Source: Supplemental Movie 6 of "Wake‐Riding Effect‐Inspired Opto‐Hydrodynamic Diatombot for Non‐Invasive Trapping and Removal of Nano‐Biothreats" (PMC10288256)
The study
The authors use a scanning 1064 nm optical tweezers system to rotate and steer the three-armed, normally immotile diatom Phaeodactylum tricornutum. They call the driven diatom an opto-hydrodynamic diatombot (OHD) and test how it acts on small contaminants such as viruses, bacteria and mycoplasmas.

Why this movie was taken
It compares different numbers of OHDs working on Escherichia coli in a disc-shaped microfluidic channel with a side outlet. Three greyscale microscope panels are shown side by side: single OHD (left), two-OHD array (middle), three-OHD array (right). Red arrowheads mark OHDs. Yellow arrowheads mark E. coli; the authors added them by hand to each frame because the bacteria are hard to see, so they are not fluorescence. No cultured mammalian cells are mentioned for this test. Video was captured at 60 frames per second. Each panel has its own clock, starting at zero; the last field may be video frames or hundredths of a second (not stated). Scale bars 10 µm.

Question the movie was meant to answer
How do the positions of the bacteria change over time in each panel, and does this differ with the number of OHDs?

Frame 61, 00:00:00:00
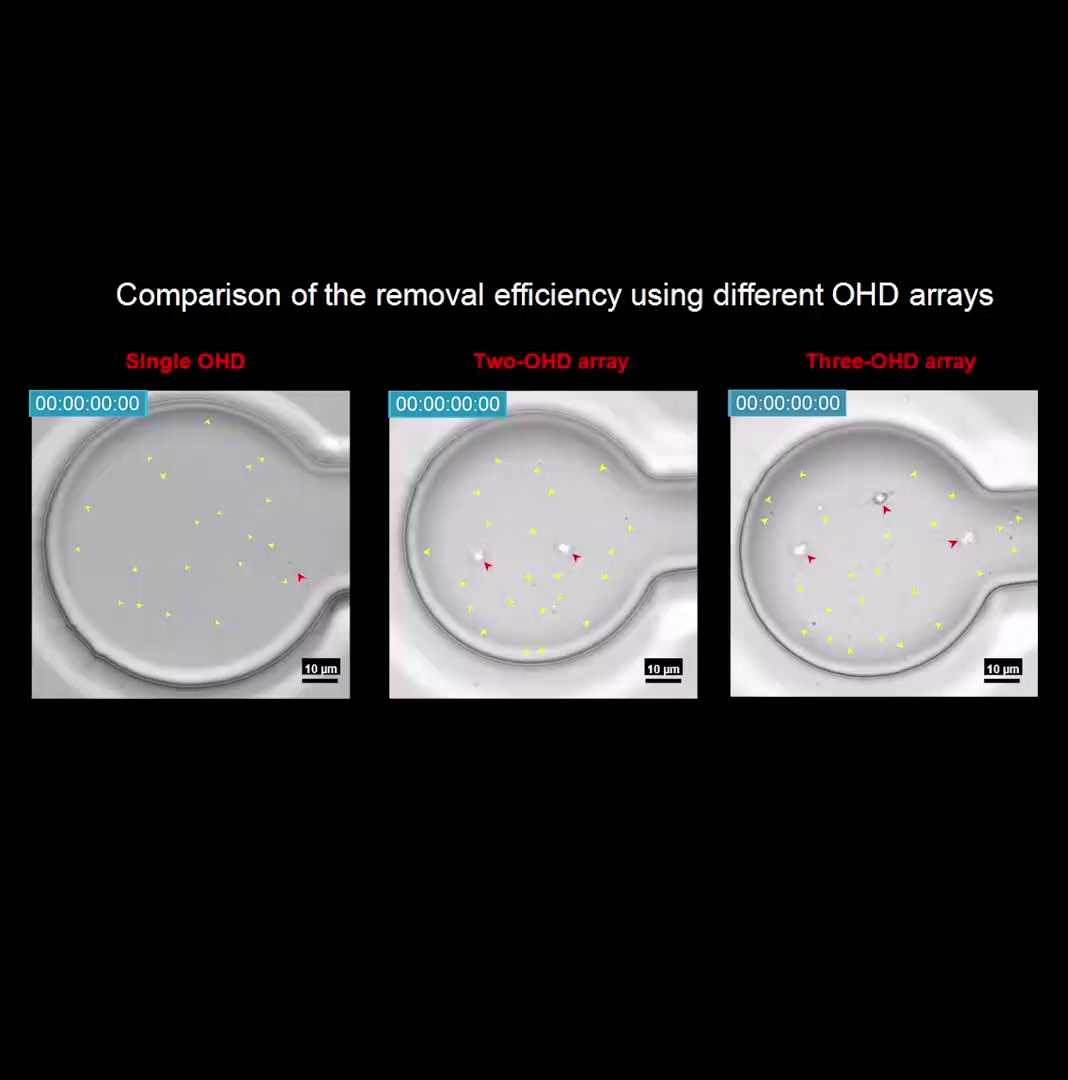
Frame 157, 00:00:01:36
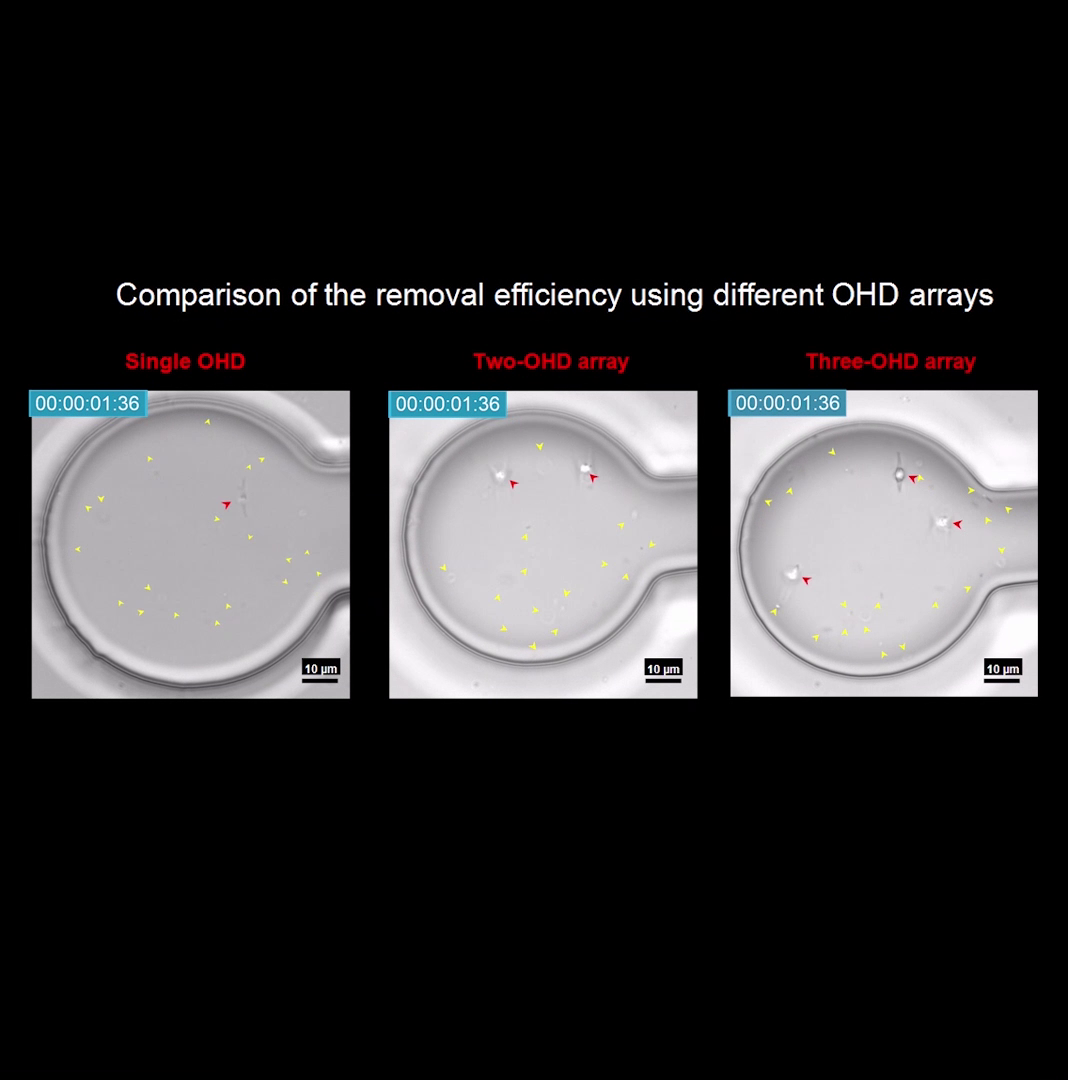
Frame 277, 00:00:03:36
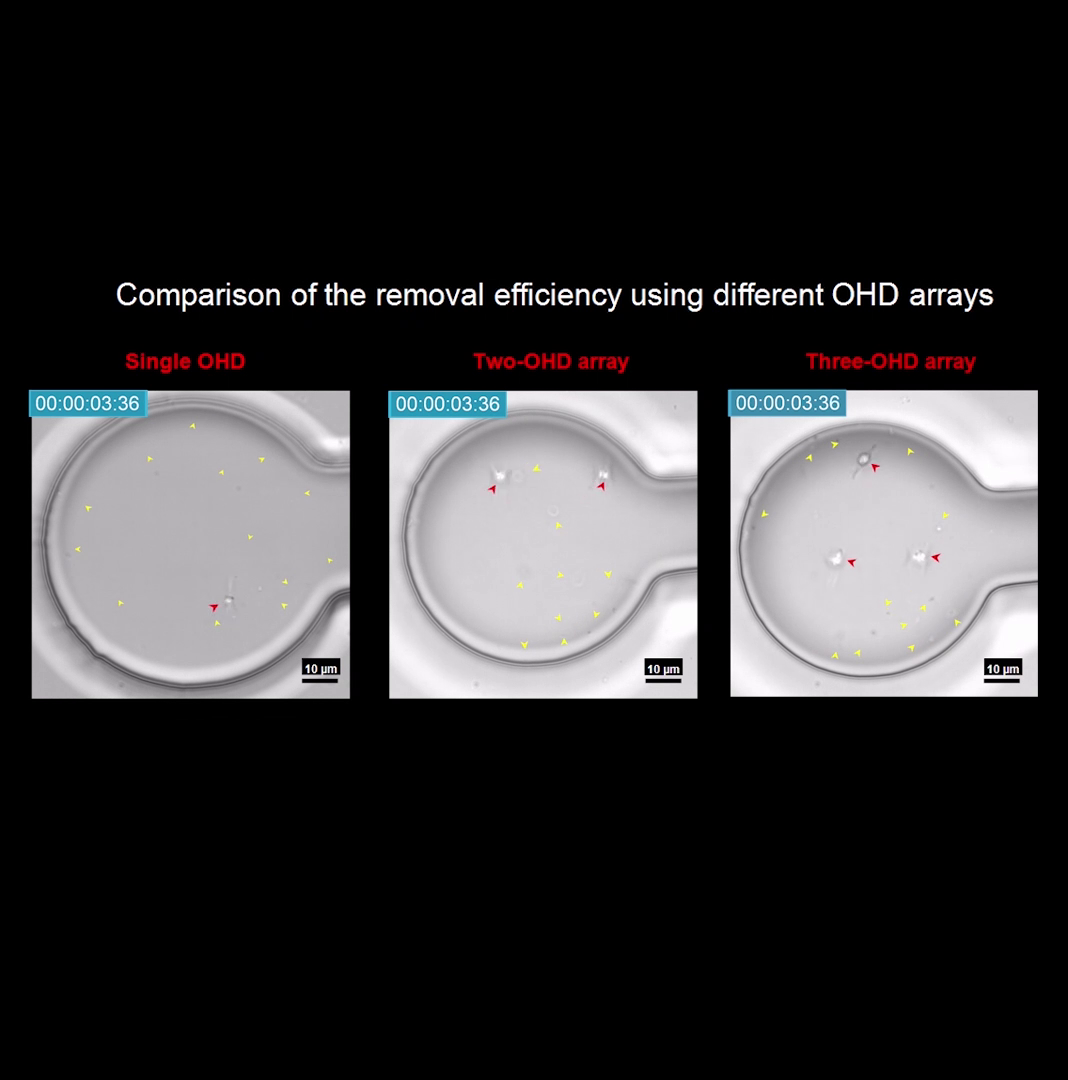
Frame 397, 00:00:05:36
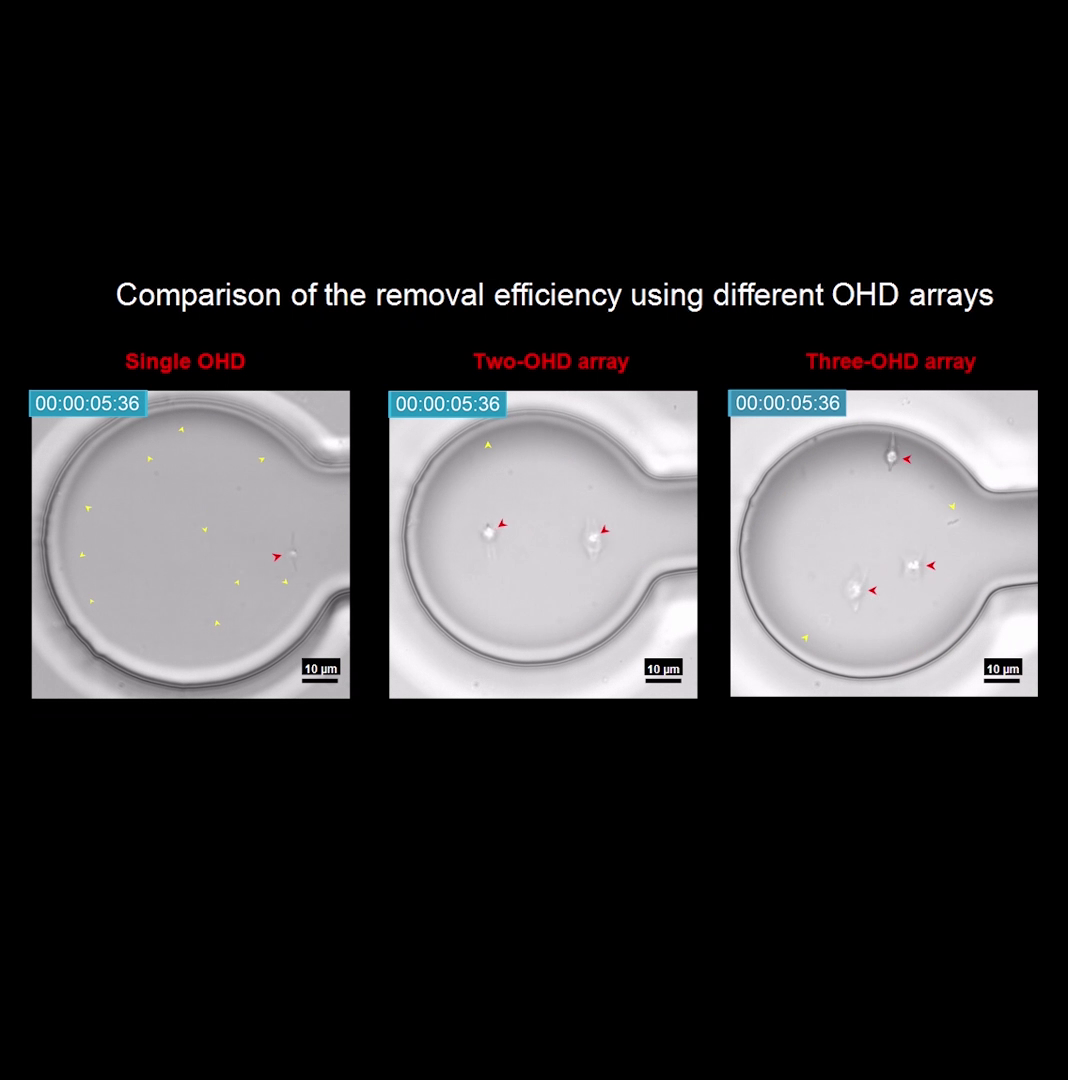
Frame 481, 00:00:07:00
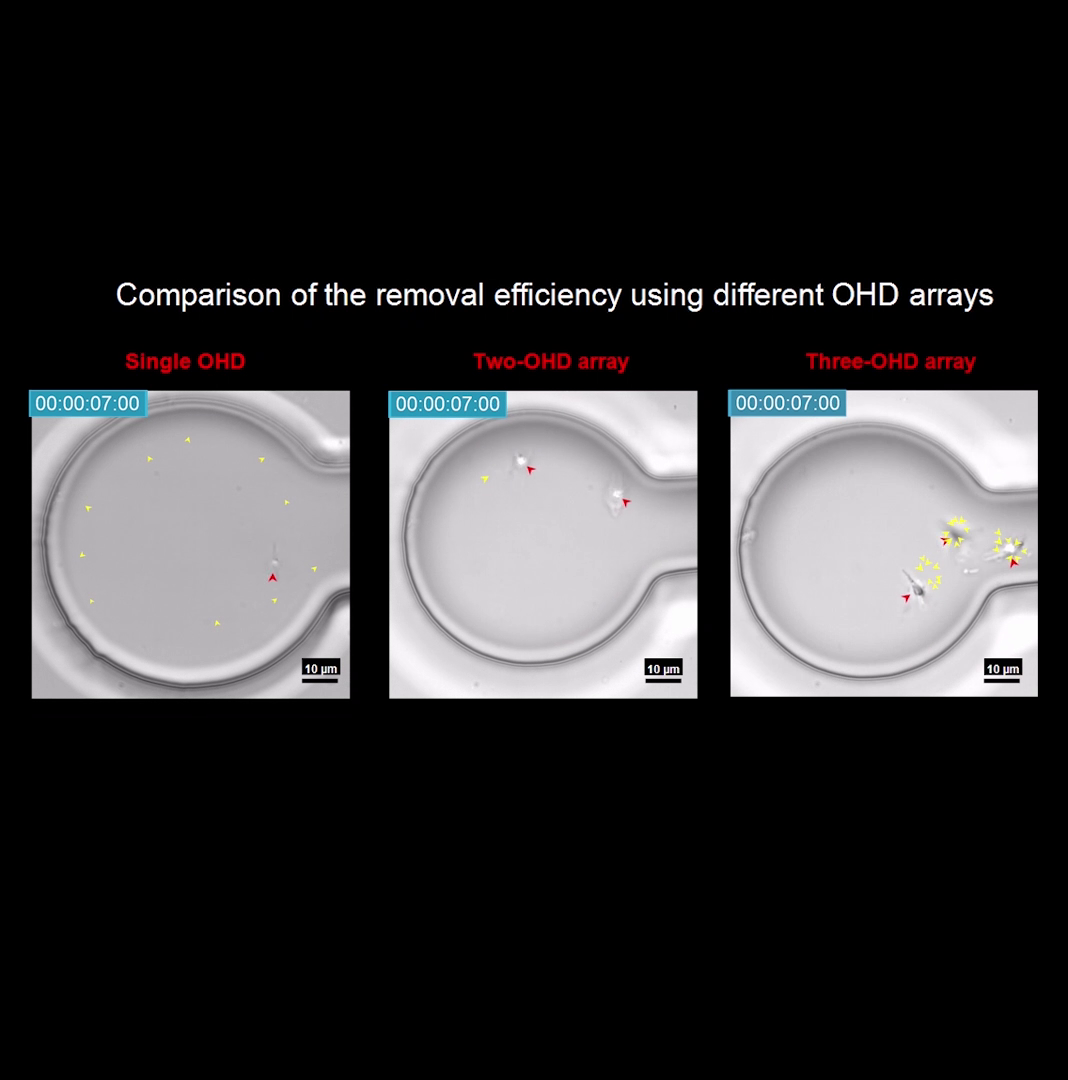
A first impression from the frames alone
The trap may stand the three-armed diatom on edge, and the cell relaxes flat when orbiting stops. Seen: from 0 s to about 6.3 s the trio's uppermost cell looks like a two-armed spindle with a bright body. Its tilt changes but a clear third arm is never shown. After orbiting ends, the upper diatom lies with three dark arms in view. The single diatom's arms also swing when its orbit ends, and the lower trio cell turns from bright to dark between frames 466 and 481. Known: optical traps tend to align the long parts of a particle with the beam axis. Inference: the working rotor may have one arm along the beam, with the plane of its arms upright. The flow-generating shape would then be an edge-on paddle or post, not the flat tripod usually pictured, and losing this pose could be part of release. The cut before frame 466 means the cell may not be the same one.

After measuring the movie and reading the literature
Some laser-driven diatoms seem to work edge-on
In 2 of 6 laser-driven diatoms in this movie only two opposite arms are seen while the cell circles, as if a three-armed cell stood on edge, a pose the authors already draw and simulate; the movie does not show that stopping the circling makes it fall flat.

What the movie cannot show comes first. There is no depth information, no uncut link between the two-armed orbiting cell and the later three-armed one, and no mark of when the trap is on. My control on the later flat cell recovered three arms near 120° apart in only 1 of 8 settings because one arm is pale, so a missed arm is possible. 

Phaeodactylum tricornutum is used here as a three-armed body dragged round a ring by a scanning laser trap. In the three-OHD panel the uppermost cell shows a bright body with two thin arms in line: the angle between them has a median of 171°, with 48 of 60 sampled frames at 160° or more and 0 of 60 at 105-135°. A flat tripod with a lost arm would give 120°; an upright one gives 180°. Edge-on is the better reading for this cell, but a fusiform cell would look the same. 

It is not a rule for all rotors. The single OHD also shows two opposite arms; the other four cells show a bright core with streaks, so the pose is clear in 2 of 6. None of 4 other movies repeats it cleanly, and in Movie S4 the moving cell shows one long arm and two short lobes, which argues against one fixed pose. 

The claim that the cell relaxes flat when orbiting stops is not supported. In the one cell followed, two arms remain at 449-475 and 483-487, after orbiting ended, and three dark arms appear only at 489, in a single 1/30 s step in which diatoms and bacteria jump. Earlier discontinuities lie at 447/449, 475/477 and 481/483. The paper turns the laser off for release and then uses a weak central trap, which could explain a later flat view; this too is untested. 

The source paper already holds the upright idea. Figures 1, 2, 3a, 4b-I and S22 draw one arm along the beam, and the optical pressure is plotted in x-z. Fig. 4b prints the spindle at 6.3 s and the three-armed cell at 7.3 s without comment. The text I read does not measure orientation. The nearest other paper opened, PMC6911073, states that trapped rods turn along the beam. 

What remains is an arm angle for one cell and a possible mid-orbit change of pose near frame 305, itself next to a possible edit. Interest is low.

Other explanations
1. Fusiform cell, or not the same cell as the later three-armed one (about 20%). For: two arms in line is the fusiform look; fusiform is a normal morphotype (search openings); cuts break identity. Against: paper says triradiate cells are used, and the cell marked uppermost later has three arms. It cannot be excluded for the single OHD, which I never saw with three arms. 
2. Flat cell with one arm hidden by focus (under 10%). Predicts 120°, seen in 0/60; but the control shows pale arms can be missed. 
3. Later flat view caused by laser switch-off, the weaker 5 mW central trap, handling, or settling, rather than by the end of orbiting (about 70% for the post-orbit part). For: text on laser off and 5 mW trap; OHD set on glass for observation in a bead test. Against: trap state not shown in the movie. 
4. Bright-to-dark turn of the lower cell is a focus change or splice: it falls on the 475->477 discontinuity, when the upper cell blurs too.

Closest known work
PMC10288256 (source, opened): the same upright pose, drawn and simulated; pose not measured from images. PMC6911073 (opened, passages): E. coli rods in a fixed trap turn along the beam axis, and an oscillating trap lays them in the focal plane; same principle, different shape, no orbit. Search only, not opened: PMC5318951 (trapped rod-shaped samples), PMC8072121 and PMC8977783 (morphotypes). No closer trapped triradiate paper in the searches. Left as new: only an image-based arm angle for one cell, and a possible change of pose in mid-orbit.

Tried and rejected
First polar-profile run gave no output, redone on local crops. The automatic centre failed on the flat cell; hand-fixed hub gave the expected three arms in 1 of 8 settings. Late three-peak counts are contaminated by arrowheads. S5 tracker failed in 4 of 8 frames. Lower cell's bright-to-dark turn rejected as pose evidence. The remark that the single diatom's arms swing at the end of its orbit was not tested. S2 (simulation) not opened.

